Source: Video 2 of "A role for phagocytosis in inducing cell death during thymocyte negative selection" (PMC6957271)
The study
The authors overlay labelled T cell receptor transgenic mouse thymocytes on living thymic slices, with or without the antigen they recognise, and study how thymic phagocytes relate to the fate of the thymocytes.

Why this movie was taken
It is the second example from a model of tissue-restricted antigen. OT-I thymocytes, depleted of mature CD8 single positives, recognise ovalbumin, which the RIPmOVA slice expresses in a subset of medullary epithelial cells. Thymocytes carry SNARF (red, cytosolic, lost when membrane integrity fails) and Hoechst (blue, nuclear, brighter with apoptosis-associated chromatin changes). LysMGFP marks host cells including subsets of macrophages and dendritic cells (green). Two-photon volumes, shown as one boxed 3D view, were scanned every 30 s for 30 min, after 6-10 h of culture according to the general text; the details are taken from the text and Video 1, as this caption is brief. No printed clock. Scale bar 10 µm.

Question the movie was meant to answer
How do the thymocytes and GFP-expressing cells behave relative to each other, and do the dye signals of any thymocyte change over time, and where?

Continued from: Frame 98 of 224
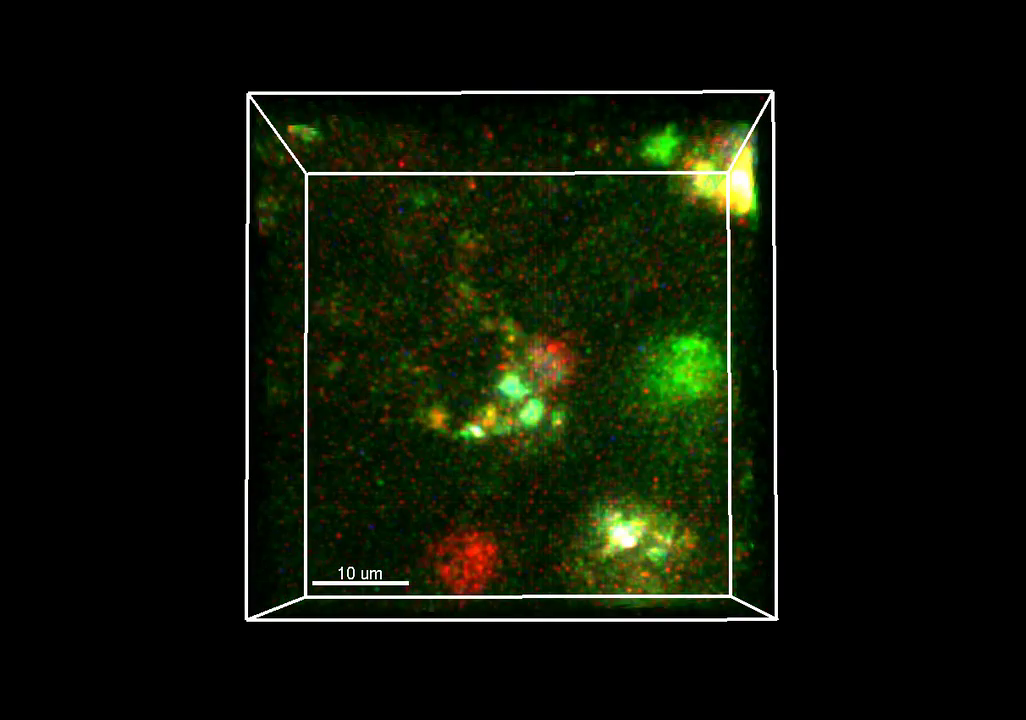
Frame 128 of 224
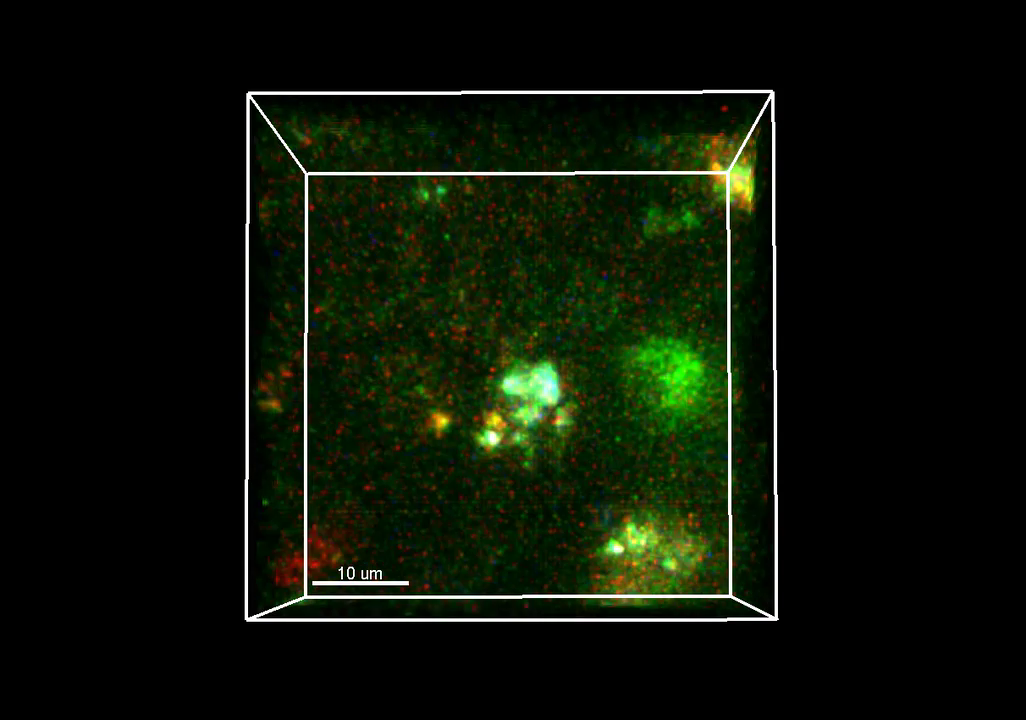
The SNARF-positive body held by the mixed-signal cluster probably finishes dying here, while already in contact with a likely phagocyte. Its SNARF goes first: it shrinks to a partial rim and within about 1 min is no stronger than expected from the granules alone, as when a membrane fails. Over the next 3 min a bluish haze in the same place strengthens into a pale body about 4 µm long, with Hoechst rising about fourfold, consistent with condensing chromatin. The neighbouring granules do not gain Hoechst signal, so neither focus nor a general brightening explains the change.

GFP signal rises in the body at the same time. It could be phagocyte cytoplasm wrapping the corpse, spillover from bright Hoechst, or a granule moving over it. The cluster also draws into a tighter group around the body, which suggests engulfment without resolving a closed phagosome.

By contrast, the other SNARF-positive cell dims but crawls about 15 µm to the volume's edge, so its dimming probably reflects position, not death. The rounded LysMGFP cell stays apart from the dying body.

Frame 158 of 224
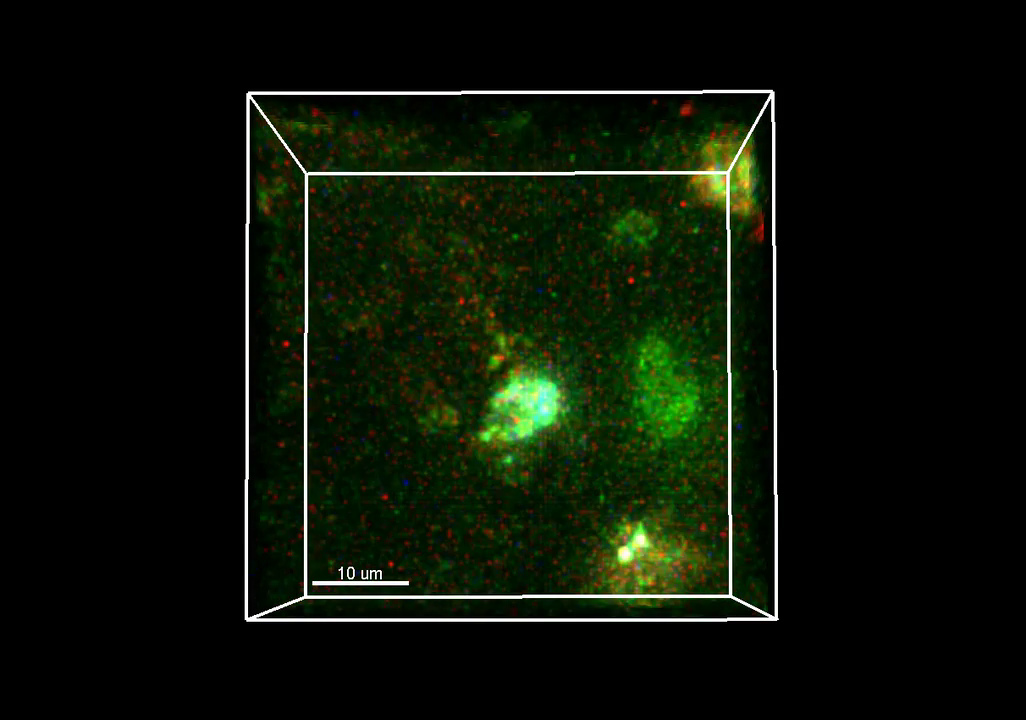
The dead thymocyte's remains now appear to be held inside the granular cell, which fits clearance by a phagocyte. The pale body stays in place, and no intact SNARF-positive cell returns beside it, so membrane failure still looks likely. Its brightest lobe, about 3 by 5 µm, holds roughly half again as much Hoechst signal for about five successive scans. Neighbouring granules brighten clearly in only some of those scans, so chromatin may be condensing further. The lobe brightens in all channels and partly saturates, however, and then dims in the last scan, so depth and spillover still limit this reading.

The granules, first spread over about 10 µm, loosen and regroup, ending packed around the body in a rounded mass about 8 µm across with a GFP-rich margin. Phagosomes gathering and beginning to process the corpse could do this, though neither a closed phagosome nor digestion is resolved.

The rounded LysMGFP cell elongates and dims but stays several micrometres away, so it takes no visible part in clearance. The other SNARF-positive thymocyte disappears at the volume's edge, probably by crawling out. Vesicles in the second, weakly GFP-positive area keep regrouping, so such rearrangement alone does not prove engulfment.

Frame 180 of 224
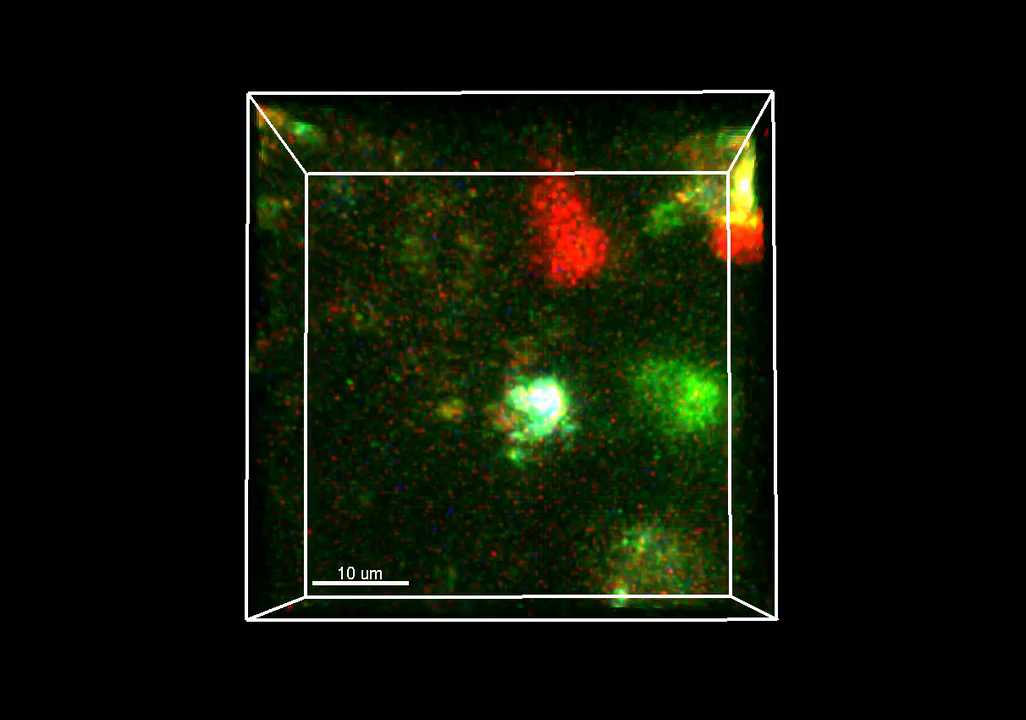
The phagocyte probably keeps hold of the corpse and packs it more tightly, while living thymocytes crawl in around it. The mixed-signal mass, about 8 µm across, resolves into a rounder, brighter body about 5 µm wide beside granules that separate and regroup. This fits condensed remains in a phagosome with vesicles moving around it, but no enclosing membrane is resolved. The body brightens sharply, dims and brightens again in all channels, so saturation or depth prevents reading this as more chromatin condensation or returning SNARF.

A new thymocyte enters and crawls about 10 µm inward, stretching into a broad front and narrow trailing end. Strong SNARF without a Hoechst rise indicates a living cell, still about 10 µm from the corpse. Another SNARF-positive thymocyte appears at the volume's edge against a granular GFP-positive area. Their signals overlap strongly, suggesting contact, though it could be projection.

The LysMGFP cell concentrates its GFP signal on the side away from the corpse, probably by shifting its body, and still takes no visible part in clearance.

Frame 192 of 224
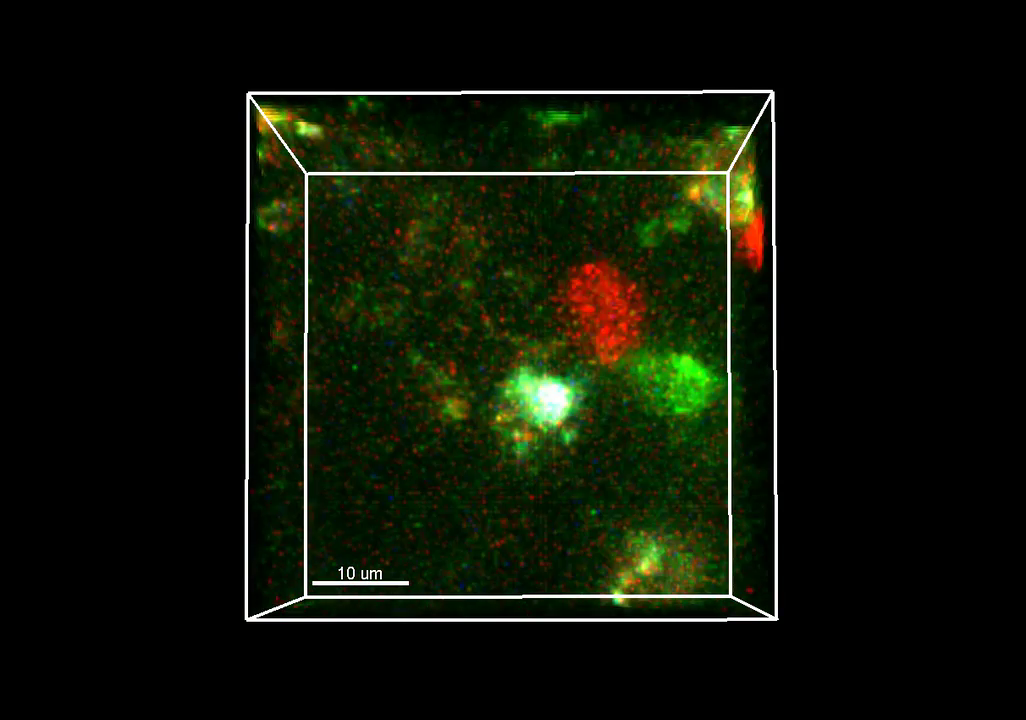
The new thymocyte crawls toward the two host cells and probably touches the LysMGFP cell, the first close approach between that cell and a living thymocyte since early in the movie. It advances about 9 µm, likely over only a few scans, and its broad front tapers until the leading tip meets the GFP cell's dimmer margin. There is almost no overlap, so this could be a first touch or two cells at different depths. The tip also passes within about 5 µm of the corpse-bearing mass without joining it. SNARF looks slightly weaker and grainier at the end, but there is no Hoechst rise, so this is not evidence of death.

The phagocyte still holds the pale body in place while nearby granules regroup, consistent with corpse retention; the body's varying brightness does not show digestion.

The thymocyte at the volume's edge remains beside its granular GFP-positive area with its SNARF retained, but their overlap shrinks as it slips partly out of view, so stable capture is not supported.

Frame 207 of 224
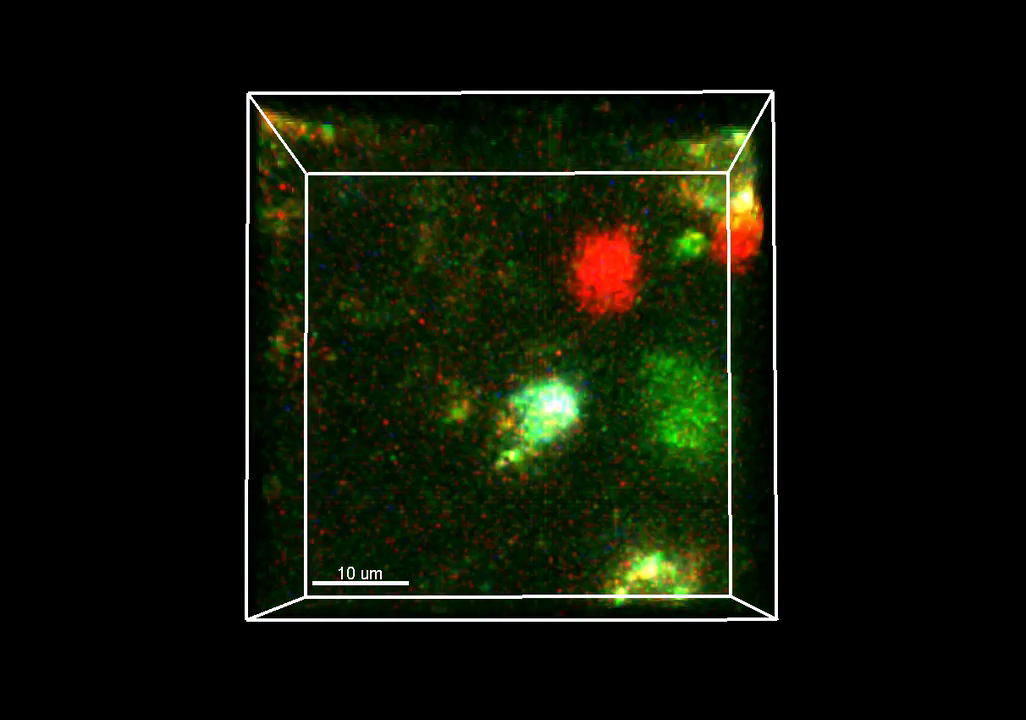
The new thymocyte lingers between the two host cells and then withdraws alive, so its probable touch with the LysMGFP cell does not become a stable arrest. It stays broad and near that cell and the corpse-bearing mass, probably for a minute or so. It then narrows, rounds up and ends about 4 µm back, opening a gap of several micrometres from the GFP cell. Its SNARF becomes stronger and more even, with no Hoechst rise, so its weaker, grainy signal reflected depth rather than leakage.

The LysMGFP cell spreads and dims on the far side of the gap, perhaps flattening or shifting in depth. The phagocyte keeps the pale body in place as its granules draw into an oval mass with a short tail, consistent with continued corpse retention.

The thymocyte at the volume's edge comes back into view, rounded and still SNARF-bright, overlapping the same granular GFP-positive area. It has now stayed beside that area for about 5 min, apart from slipping partly out of view, without signs of death. This could be a prolonged contact or overlap in depth, and close association alone has not killed it.

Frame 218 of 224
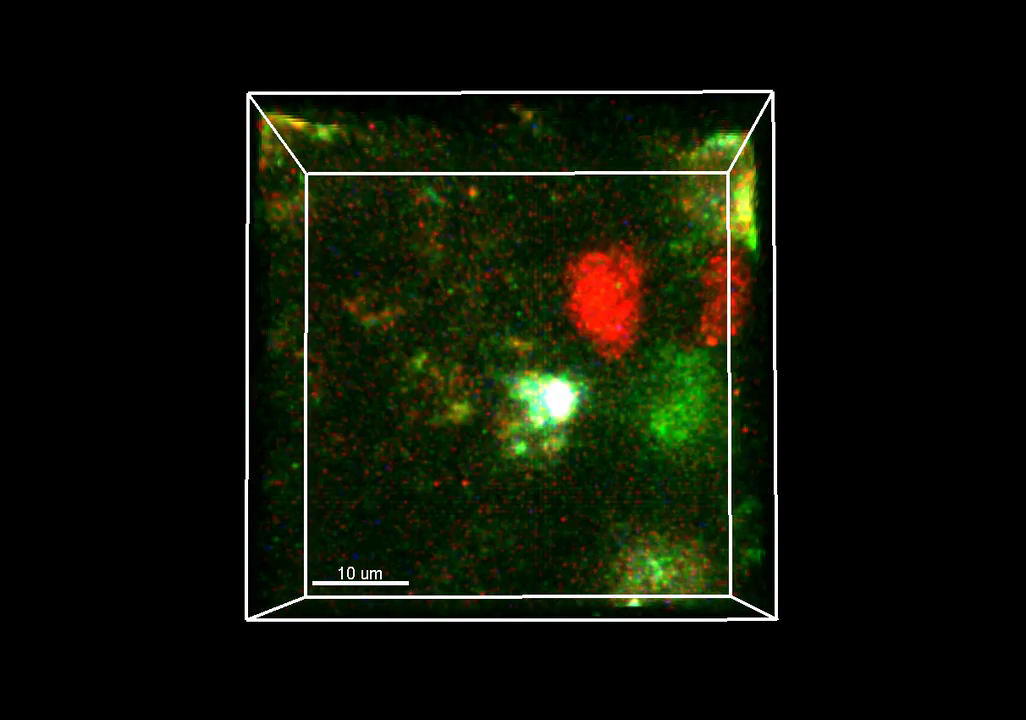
Both living thymocytes keep patrolling. The one at the volume's edge crawls off its granular GFP-positive neighbour, so the longer contact inferred there was temporary. It travels about 6 µm, ending with its near end close to the LysMGFP cell's margin. Its SNARF turns dim and patchy on the way, which could be early leakage. With active movement and no Hoechst rise, a change in depth at the edge is more likely, but this cell is worth watching.

The other thymocyte first extends a pointed end away from the host cells. It then repolarises and returns about 3 µm toward them, stretched to about 12 µm and still SNARF-bright. A gap remains to both the LysMGFP cell and the corpse-bearing mass, so renewed approach is shown but not contact.

The phagocyte still holds the remains, now a compact, saturated lobe about 3 by 4 µm with granules separating below it. This fits a condensed corpse in a phagosome, though saturation hides any further Hoechst change.

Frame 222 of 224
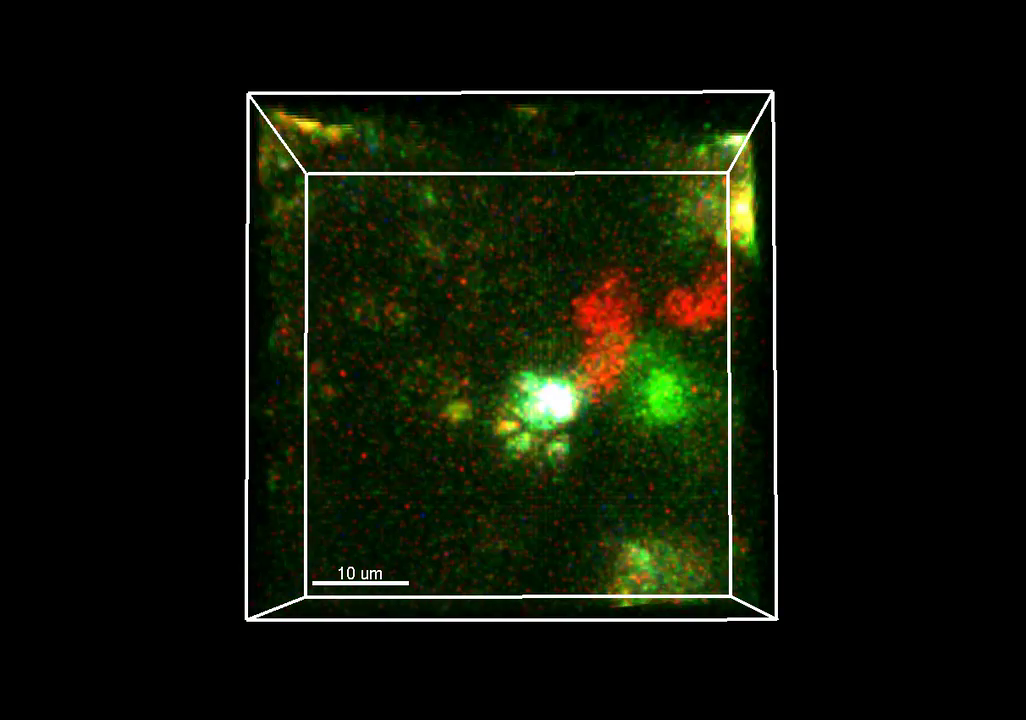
The new thymocyte pushes into the gap between the two host cells and now probably touches both, so its renewed approach has become a likely contact. In what is probably a single 30 s scan, its leading end advances about 4 µm. The cell changes from a broad oval to two lobes joined by a narrower waist, as a crawling cell does when it squeezes through a tight space. The front lobe meets the corpse-bearing mass and borders the LysMGFP cell, which becomes more compact and brighter, with a dim extension toward the thymocyte. SNARF weakens and mixes with GFP signal in that lobe, but Hoechst does not rise, so thinning, depth or an overlying host process explains this better than leakage.

The thymocyte at the edge moves a few micrometres inward and regains SNARF brightness, so its earlier dimming was not dye loss. The phagocyte keeps the corpse in place as its granules separate below. The living cell is now beside a phagocyte that holds a corpse, but contact alone does not predict its death.

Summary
Thymocytes search the medulla for self-antigen. Strong recognition can trigger apoptosis, and phagocytes clear the dying cells. The 224 frames hold 60 distinct volumes, matching one scan every 30 s.

From 0 to about 12 min, two SNARF-bright thymocytes crawled, paused and reversed near granular host cells without lasting arrest. The first left by about 7 min and the second by about 12 min, both still SNARF-bright. A small SNARF-positive body lay against a granular, probable phagocyte from the first scan. It carried several times more Hoechst signal than the free thymocytes and dimmed only briefly with its surroundings. Its SNARF held until about 11.5 min, then fell to granule level by about 14 min. Hoechst rose about fourfold there by 17 min and became brighter still, saturating intermittently, by 22 min. The remains stayed as a compact mass among regrouping granules. From about 22 min, new thymocytes crawled nearby, and in the last scan one squeezed between the corpse-bearing cell and the rounded LysMGFP cell, apparently alive.

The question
Most thymocytes touched or passed host cells and moved on with SNARF retained and no sustained Hoechst rise (frames 12–83 and 165–222). One SNARF-positive body probably lost SNARF and gained Hoechst signal at the granular phagocyte (frames 87–128), where the remains stayed through the end. It had been there for at least 11 min before the dye loss, so death at the phagocyte is better supported than later discovery of a corpse. The study's first example shows the same order: a SNARF-positive, Hoechst-tinged thymocyte against a granular host cell, dye loss in place, then a bright compact body. In a peptide-driven slice model, all 31 tracked deaths likewise occurred in contact with or inside a LysMGFP cell (PMC3660248).

The movie answers partly. The body was only 4–5 µm wide and its first contact was not seen. Its early Hoechst signal may mean apoptosis had already begun, or may come from overlapping granules. Depth and saturation weaken the late Hoechst reading, and engulfment is not resolved. Contact before membrane failure does not show that the phagocyte caused death.

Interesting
1. The host cells seem to differ in role. The granular cell held the remains, while the rounded LysMGFP cell a few micrometres away took no visible part. These could be a macrophage and a dendritic cell, or two states of one type. Confidence is low to moderate; staining the imaged slice for MerTK, F4/80 and CD11c would test it.

2. Living thymocytes visited probable phagocytes repeatedly and left, one after about 5 min beside a granular cell. Contact alone is therefore not lethal; in the peptide model about half of viable thymocytes also touched phagocytes (PMC3660248). Phagocytes may keep only cells showing death signals, or these visits may be chance encounters. The visits are fairly certain, the selectivity is not. Tracking in antigen-free slices, with a caspase reporter and phosphatidylserine blockade, would separate these.

3. The probable phagocyte held mixed-signal granules from the start, which regrouped and packed around the remains. They could be earlier meals feeding a maturing phagosome, or autofluorescent lysosomes. Similar regrouping without a corpse in the other granular area keeps confidence low. Imaging slices without added thymocytes, then using a pH-sensitive corpse label and a membrane marker, would test this.

